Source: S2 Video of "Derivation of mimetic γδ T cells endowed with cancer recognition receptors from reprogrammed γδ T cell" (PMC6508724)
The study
The authors reprogram a human Vγ9Vδ2 T cell from donor blood into induced pluripotent stem cells (iPSCs), then differentiate these with a protocol normally used to make natural killer (NK) cells. They call the resulting lymphoid cells "γδ NKT cells" and test how they behave towards various human cancer and normal cells.

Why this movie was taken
It is a live-imaging coculture of γδ NKT cells with SW480 cells, a human colorectal adenocarcinoma line, set up at low cell density; a companion movie shows another such coculture. Single panel, greyscale transmitted light (looks like phase contrast; not stated), with no fluorescent marker described. Yellow circles and ovals with small numbers stay at fixed positions; the paper refers to cancer cells in one of the top circles. The time-lapse covers 48 hours; frame interval, cell ratio and scale are not given, and no clock is visible in the frames seen.

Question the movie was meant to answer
What happens to the individual SW480 cells over time, and does it depend on where the γδ NKT cells are?

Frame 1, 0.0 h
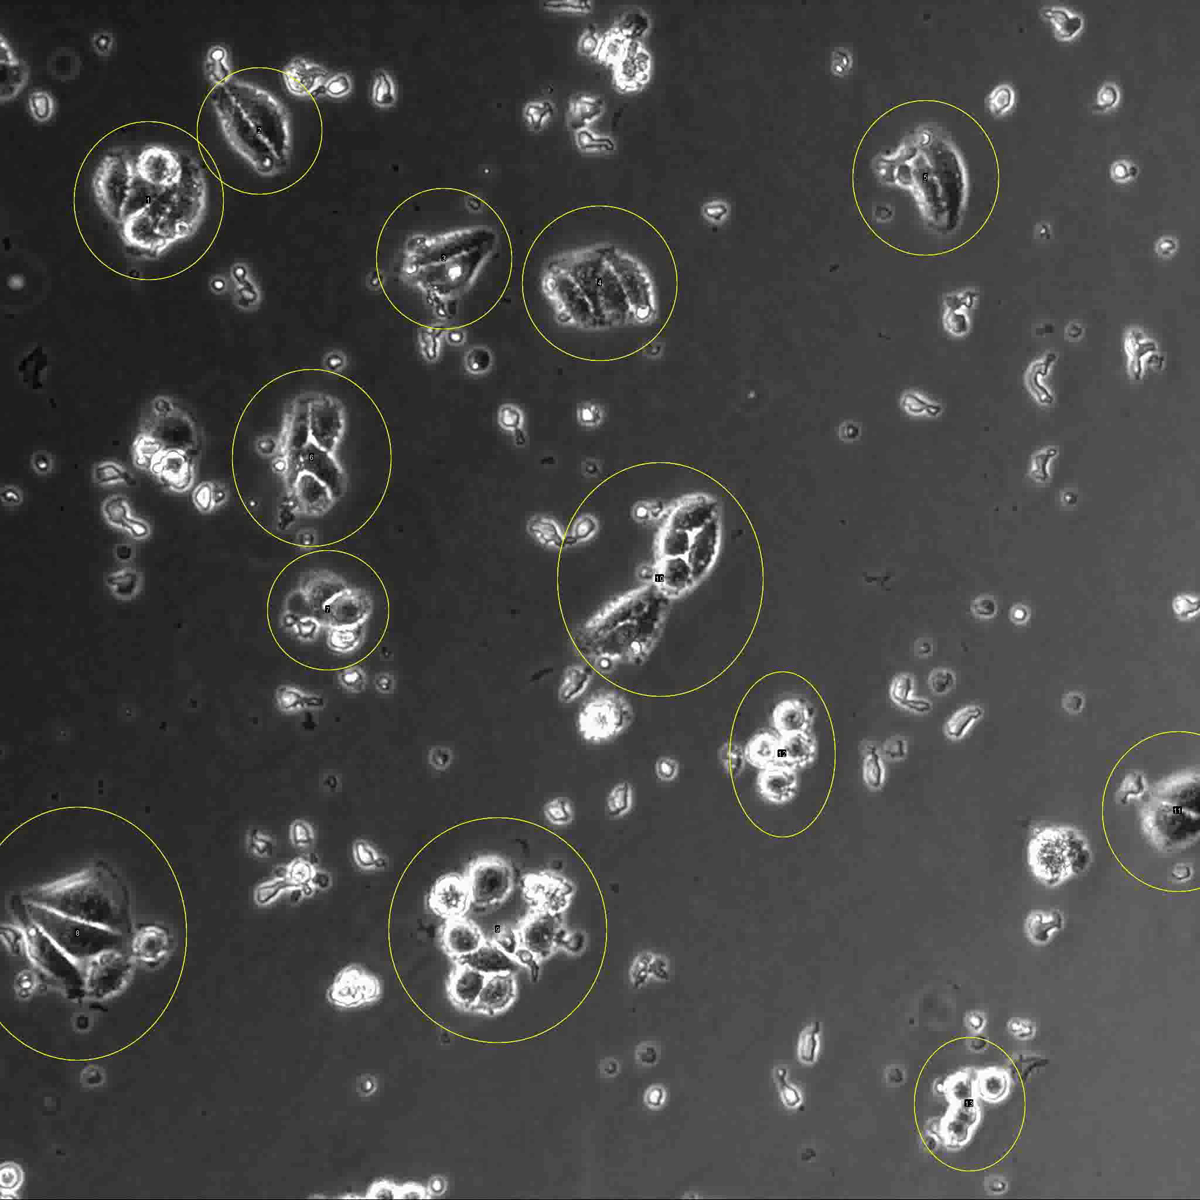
The system is a contact-killing assay: motile lymphocytes share a dish with sparse islands of adherent tumour cells. With no fluorescent marker, I identify cells by morphology. The large, flattened cells joined in small islands are SW480 carcinoma cells, and the many small cells between them are most likely γδ NKT cells. Many of these are elongated or bent, with a broad front and a narrow tail, the polarised shape of crawling lymphocytes; others are round, and may be resting or dead.

From other work, Vγ9Vδ2 receptors sense phosphoantigen-loaded butyrophilins, while NK receptors such as NKG2D read stress ligands. Either can trigger a synapse that delivers perforin and granzymes. Killing should therefore follow contact, and low density lets each island's fate be compared with its lymphocyte visits.

At the start, most islands look viable. Cells in islands 4, 6 and 8 are well spread with sharp shared borders, while groups 9 and 12 are rounder and probably less firmly attached, and island 1 carries two round cells beside flat ones. Small cells already touch islands 3, 5 and 7, but one frame cannot separate a synapse from chance proximity. A few isolated, bright, granular cells may already be dying or poorly attached, so not every later death can be credited to lymphocytes.

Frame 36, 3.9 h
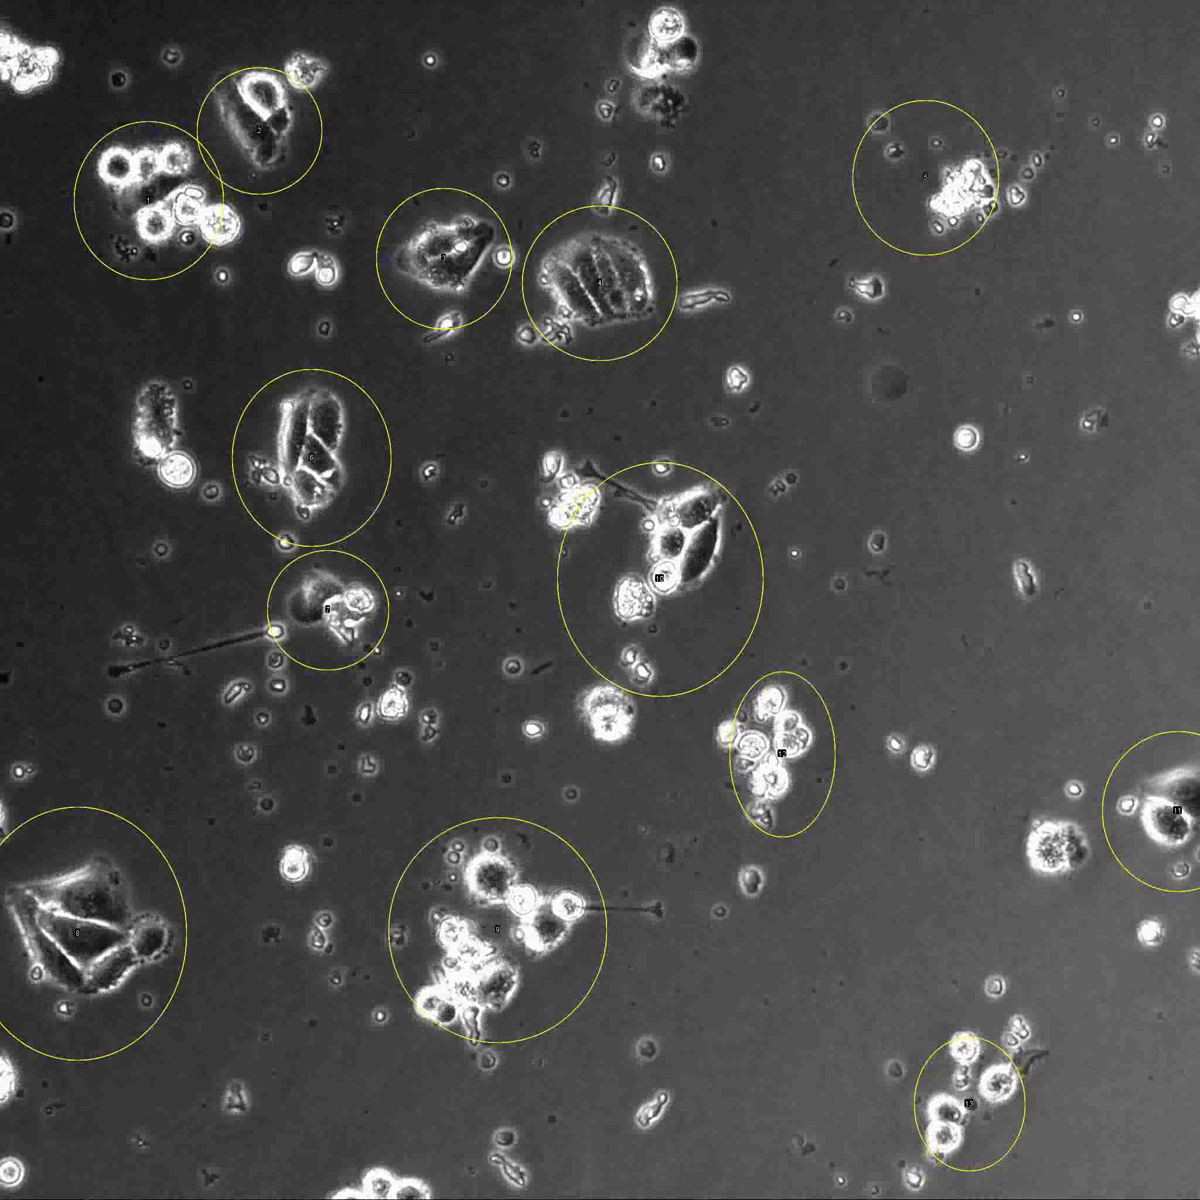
Tumour cells are now collapsing one at a time, fastest where small lymphoid cells were already attached. In island 5, a teardrop-shaped small cell stays tethered to the carcinoma pair by a thin process from 0.2 h; one partner becomes a blebbing ball by 1.8 h and the other by 2.5 h, and the lobed mass is shifted to the circle's edge by 3.8 h. A cell in island 7 is bright and blebbed by 0.7 h and pulls away by 1.3 h, leaving its flat neighbour behind. The lower part of island 10 stays spread until 1.8 h and is reduced to two round, granular bodies by 2.5 h. In island 1, a large flat cell collapses between 2.3 and 3.2 h, and several cells of island 9 follow by 4 h. Delay followed by rapid collapse fits granule-triggered apoptosis, though no frame shows granzyme delivery.

Contact alone does not predict death: island 3 was touched and stays spread, as do islands 4, 6 and 8. Nor does rounding: a smooth round cell in island 1 becomes two abutting cells between 3.5 and 3.7 h, as in mitosis.

Some small cells extend long, thin processes ending in a foot. One stands clear of any island, so these are probably lymphoid rather than tumour retraction fibres.

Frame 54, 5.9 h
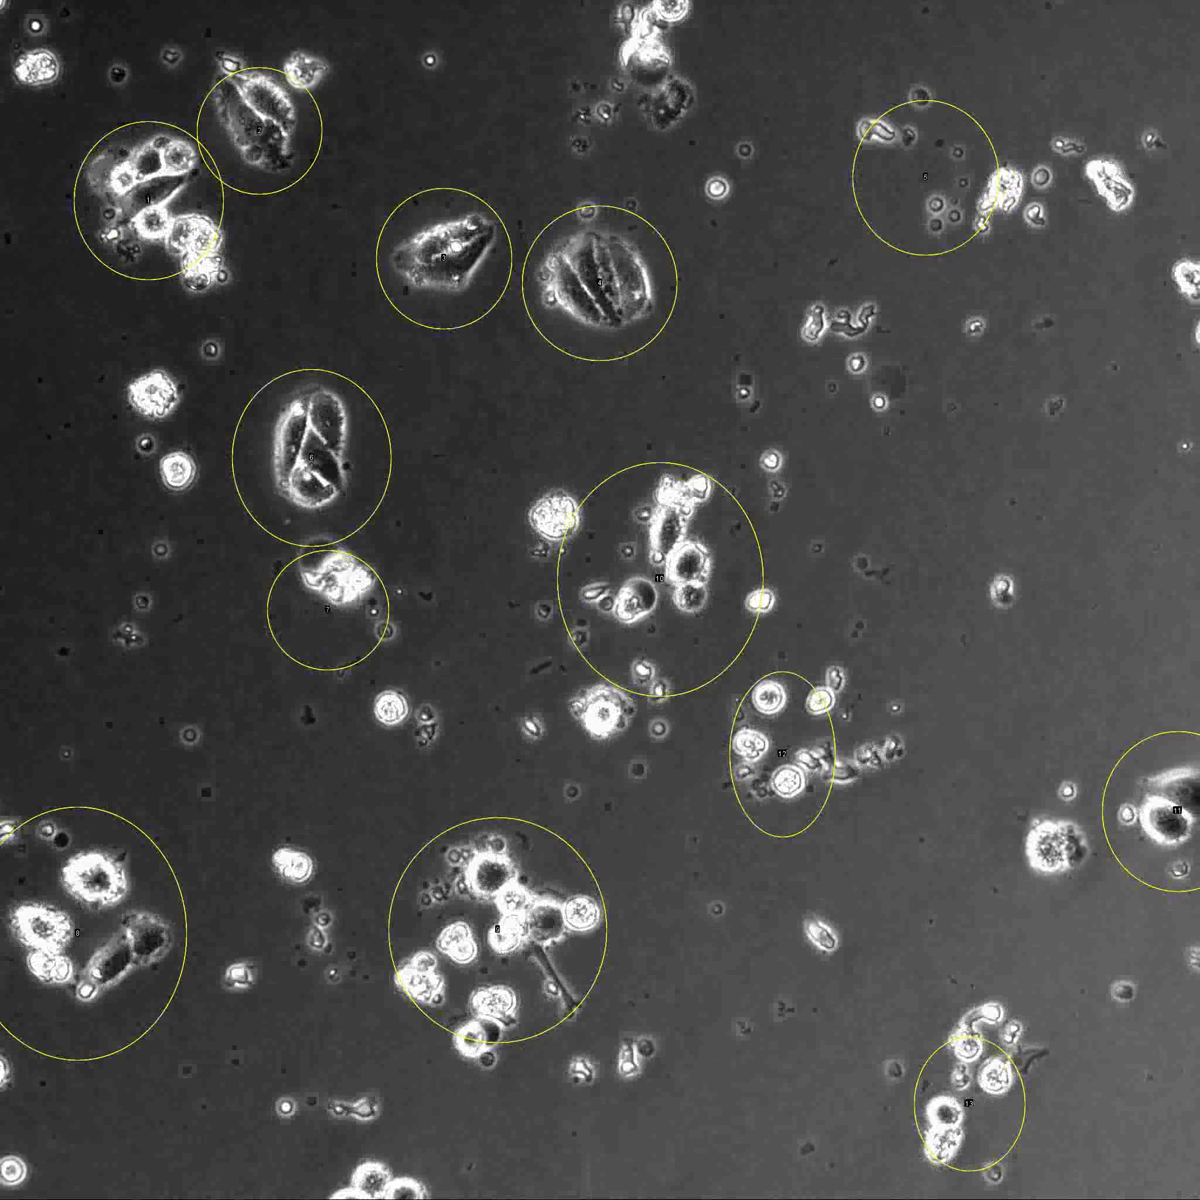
The most striking loss is in island 8, where a well-spread carcinoma sheet comes apart within about an hour. Small cells sit at one corner from about 4 h while every border holds until 4.9 h; the carcinoma cell at that corner then collapses into a bright, blebbed mass by 5.0 h, the next by 5.8 h, and the large upper cell by about 5.9 h, while two neighbours stay attached. A loss of cortical tension and adhesion this fast, starting at the contacted corner and passing cell by cell, fits apoptosis from serial lymphocyte attack. In island 10, an upper cell collapses by 5.1 h, and the spread survivor in island 7 is also lost.

Island 1 shows the opposite outcome: a second round cell splits into two by 4.6 h, and the rounded cells along its upper edge flatten and form borders by 5.9 h, so rounding there was mitosis. The bright, lobed clump beside them is what remains of the cell that collapsed earlier.

Islands 3, 4 and 6 remain spread although small cells touched them and left, so brief contact often does not kill. In other work, T cell hits on solid-tumour cells are often sublethal and have to add up [PMC8410835].

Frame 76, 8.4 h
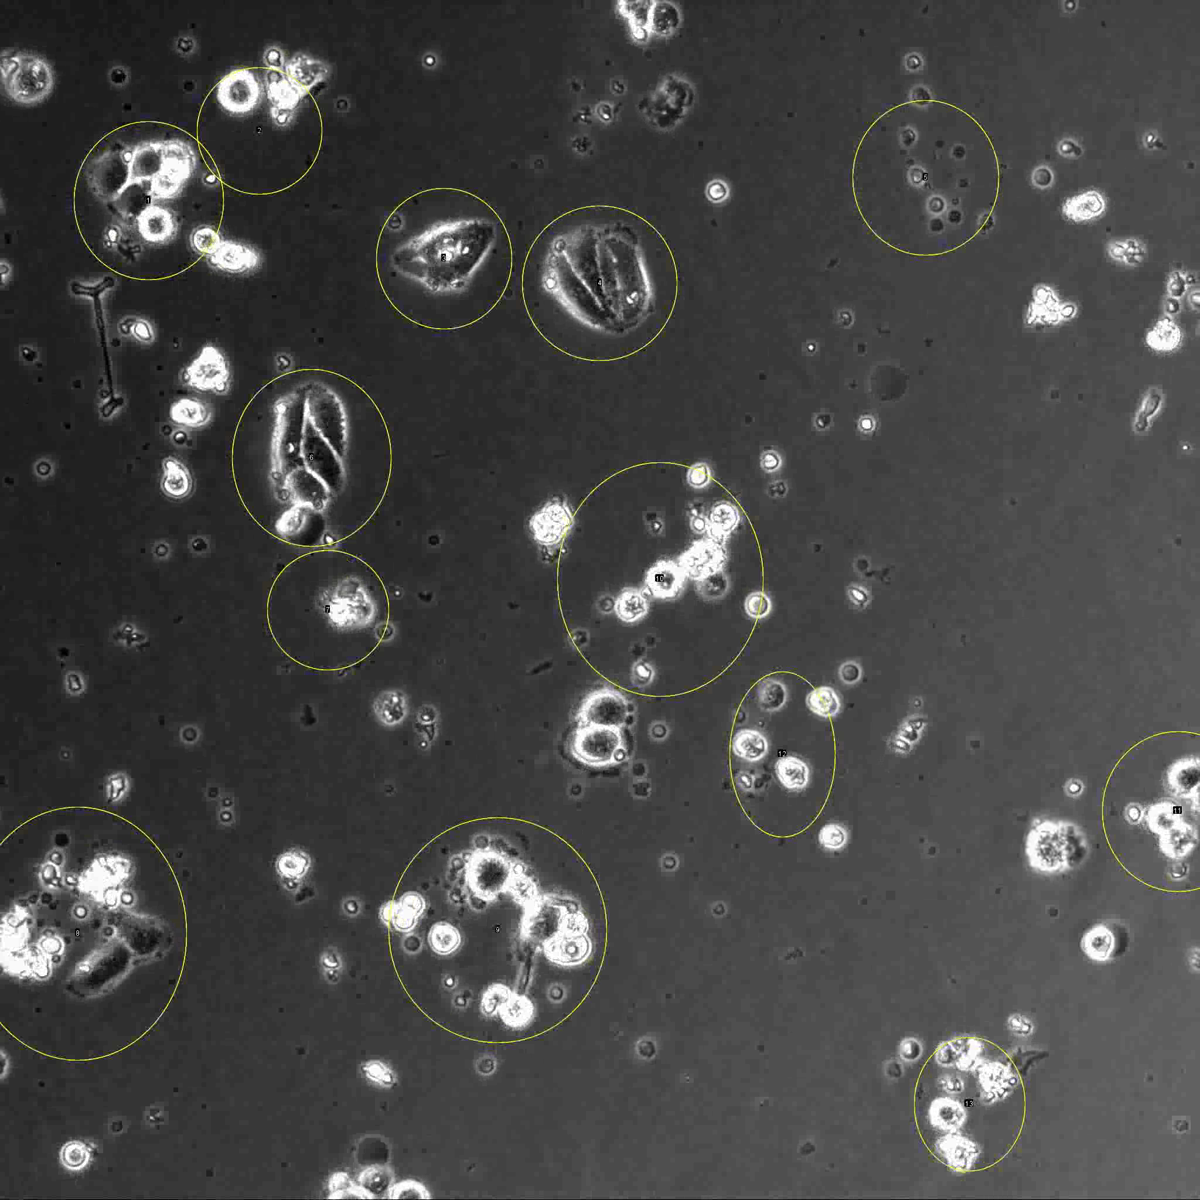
Tumour death and division now run side by side. In island 2, one of two spread cells rounds by 6.1 h and turns ragged and granular by 6.8 h, so it is probably dying. Its neighbour instead becomes a smooth sphere with a dark centre, which suggests mitotic rounding, and both lie at the circle's upper edge by 8.4 h. In island 11 a spread cell also becomes a smooth sphere by 8.0 h. Between islands 9 and 10, a rounded cell resolves into two abutting cells by 8.0 h that quickly flatten, and a sphere in island 1 probably also divides, by about 7.7 h.

Island 8 gives the clearest sign of death so far: its collapsed cells bleb and leave small round bodies on the dish, as apoptotic fragmentation would. The remaining cells of island 10 round up by 7.6 h and become granular by 8.4 h.

In island 12, an elongated lymphoid cell moves among the round cells around 6.4 h, and the uppermost loses its brightness by 6.6 h. Losing refractility fits membrane rupture, probably secondary necrosis.

Long processes appear and vanish within about an hour in islands 9 and 10, favouring active lymphoid protrusions over passive fibres. Islands 3 and 4 remain spread; island 6 mostly does, with a rounded cell at its lower end.

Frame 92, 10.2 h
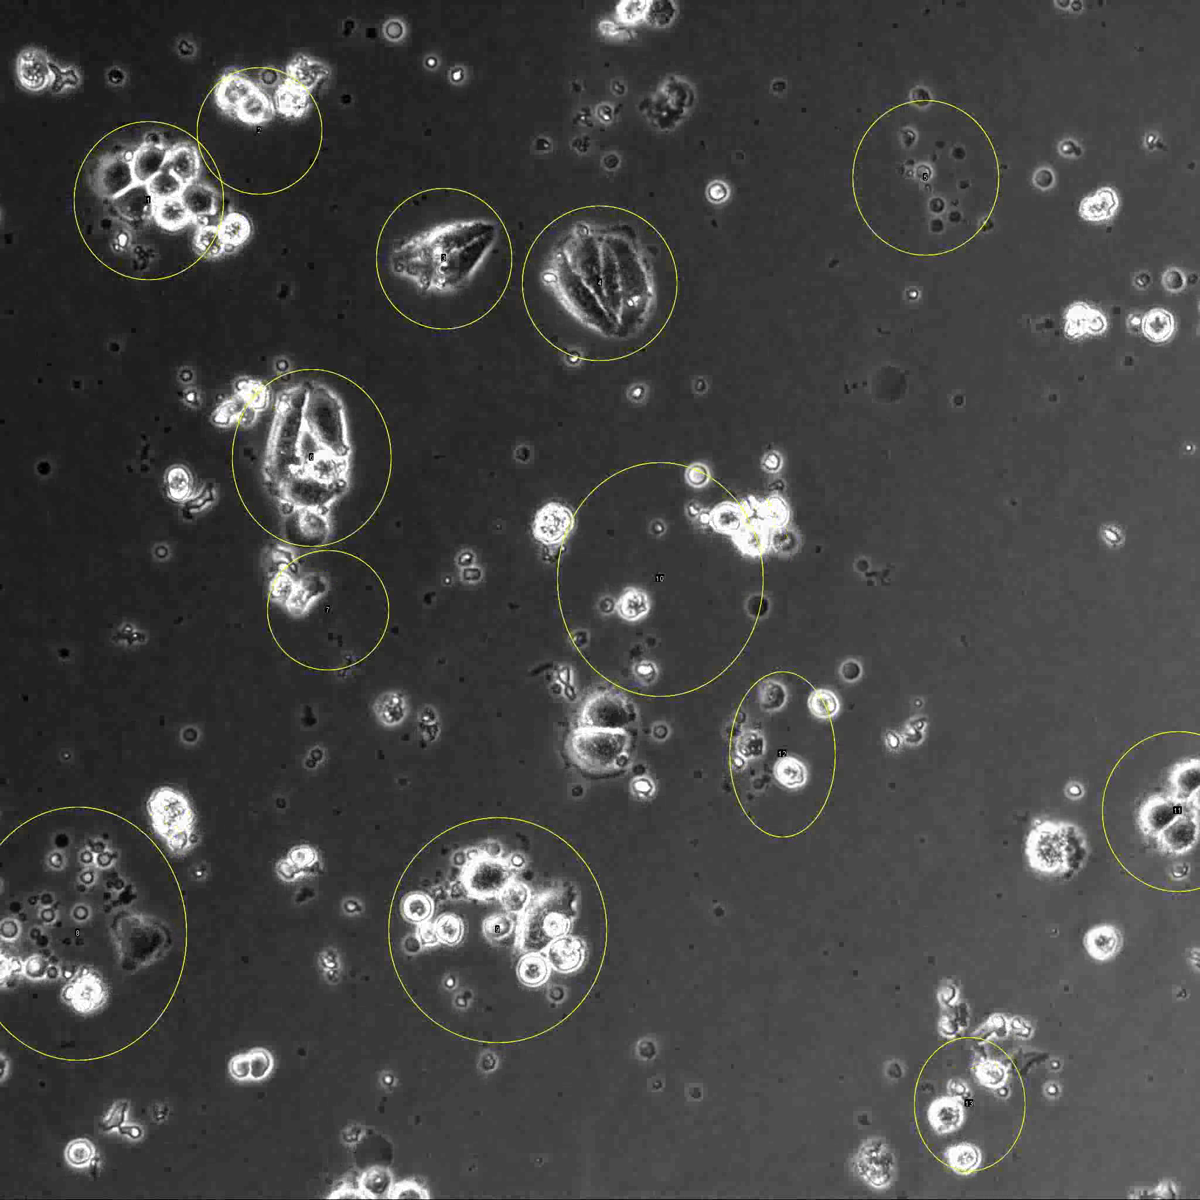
Lymphoid cells now appear to finish off damaged islands and handle the remains. In island 8, one of the two surviving neighbours stays flat until 9.3 h, with a cluster of small cells and debris close to its tip, then by 9.5 h is a bright, granular mass, while the other stays spread. This again fits rapid apoptotic collapse, one cell at a time. The earlier mass above them is carried out of the circle by about 9.9 h, leaving a scatter of small bodies behind. Remnants from islands 7, 8 and 10 shift by about a cell diameter or more in different directions, so bulk flow is unlikely; attached lymphocytes are probably towing them. A second cell in island 12 dims by 9.9 h, as expected if its membrane has ruptured.

Island 6 is now threatened: cells with long processes reach its upper edge around 9.6 h, small cells lie along its inner borders, and by 10.2 h a bright, granular mass replaces one flat carcinoma cell. That is most simply a collapsing tumour cell, though lymphocytes may be part of it.

Division continues. Island 11's sphere is two cells by 8.7 h, and island 2's round cell becomes an abutting pair by 10.2 h. Island 1 survives contact by a long process, and its cells form clear borders.

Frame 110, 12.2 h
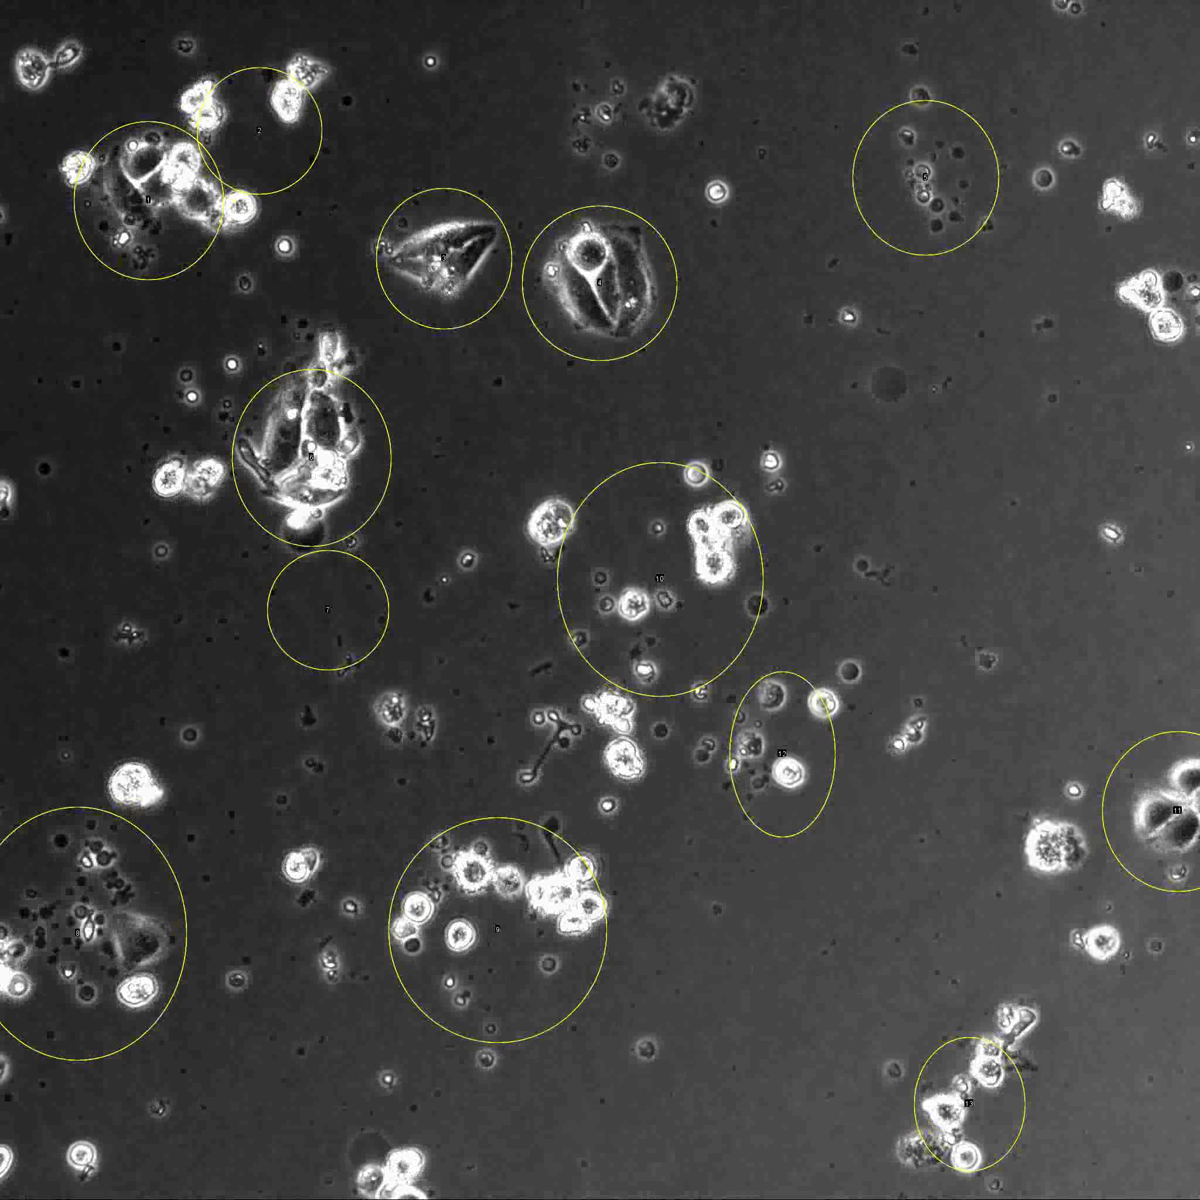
Lymphoid attack now reaches cells that had recently divided. The pair between islands 9 and 10 keeps its shared border until 11.2 h; one cell rounds by 11.3 h, a long process from below touches the other at 11.4 h, and both are separate granular masses by 11.5 h. A small round cell had sat at its edge since about 8 h, so either a delayed or a fresh hit could explain this. In island 2, the two newly divided cells turn granular by 11.5 h and are drawn toward island 1.

In island 9, a long process reaches the last spread cell by 10.9 h, and that cell narrows by 11.9 h and is a bright cluster by 12.2 h. Island 8 keeps one flat cell. Island 1 loses a flat cell at its outer side by 10.7 h and a smooth round one to the neighbouring clump by 11.7 h, yet the rest keep sharp borders, so killing takes single cells.

Lymphoid cells also probably move remains: at 11.8 h, long processes link the remnant near island 7 to a cell beside island 6, and by 12.2 h two masses lie together there, as expected if retraction hauled the remnant.

In island 4, one cell rounds from 11.5 h into a smooth sphere while its neighbours stay spread. No blebbing shows, so mitotic rounding is likelier than death. Island 6 remains partly spread despite elongated cells along its margin.

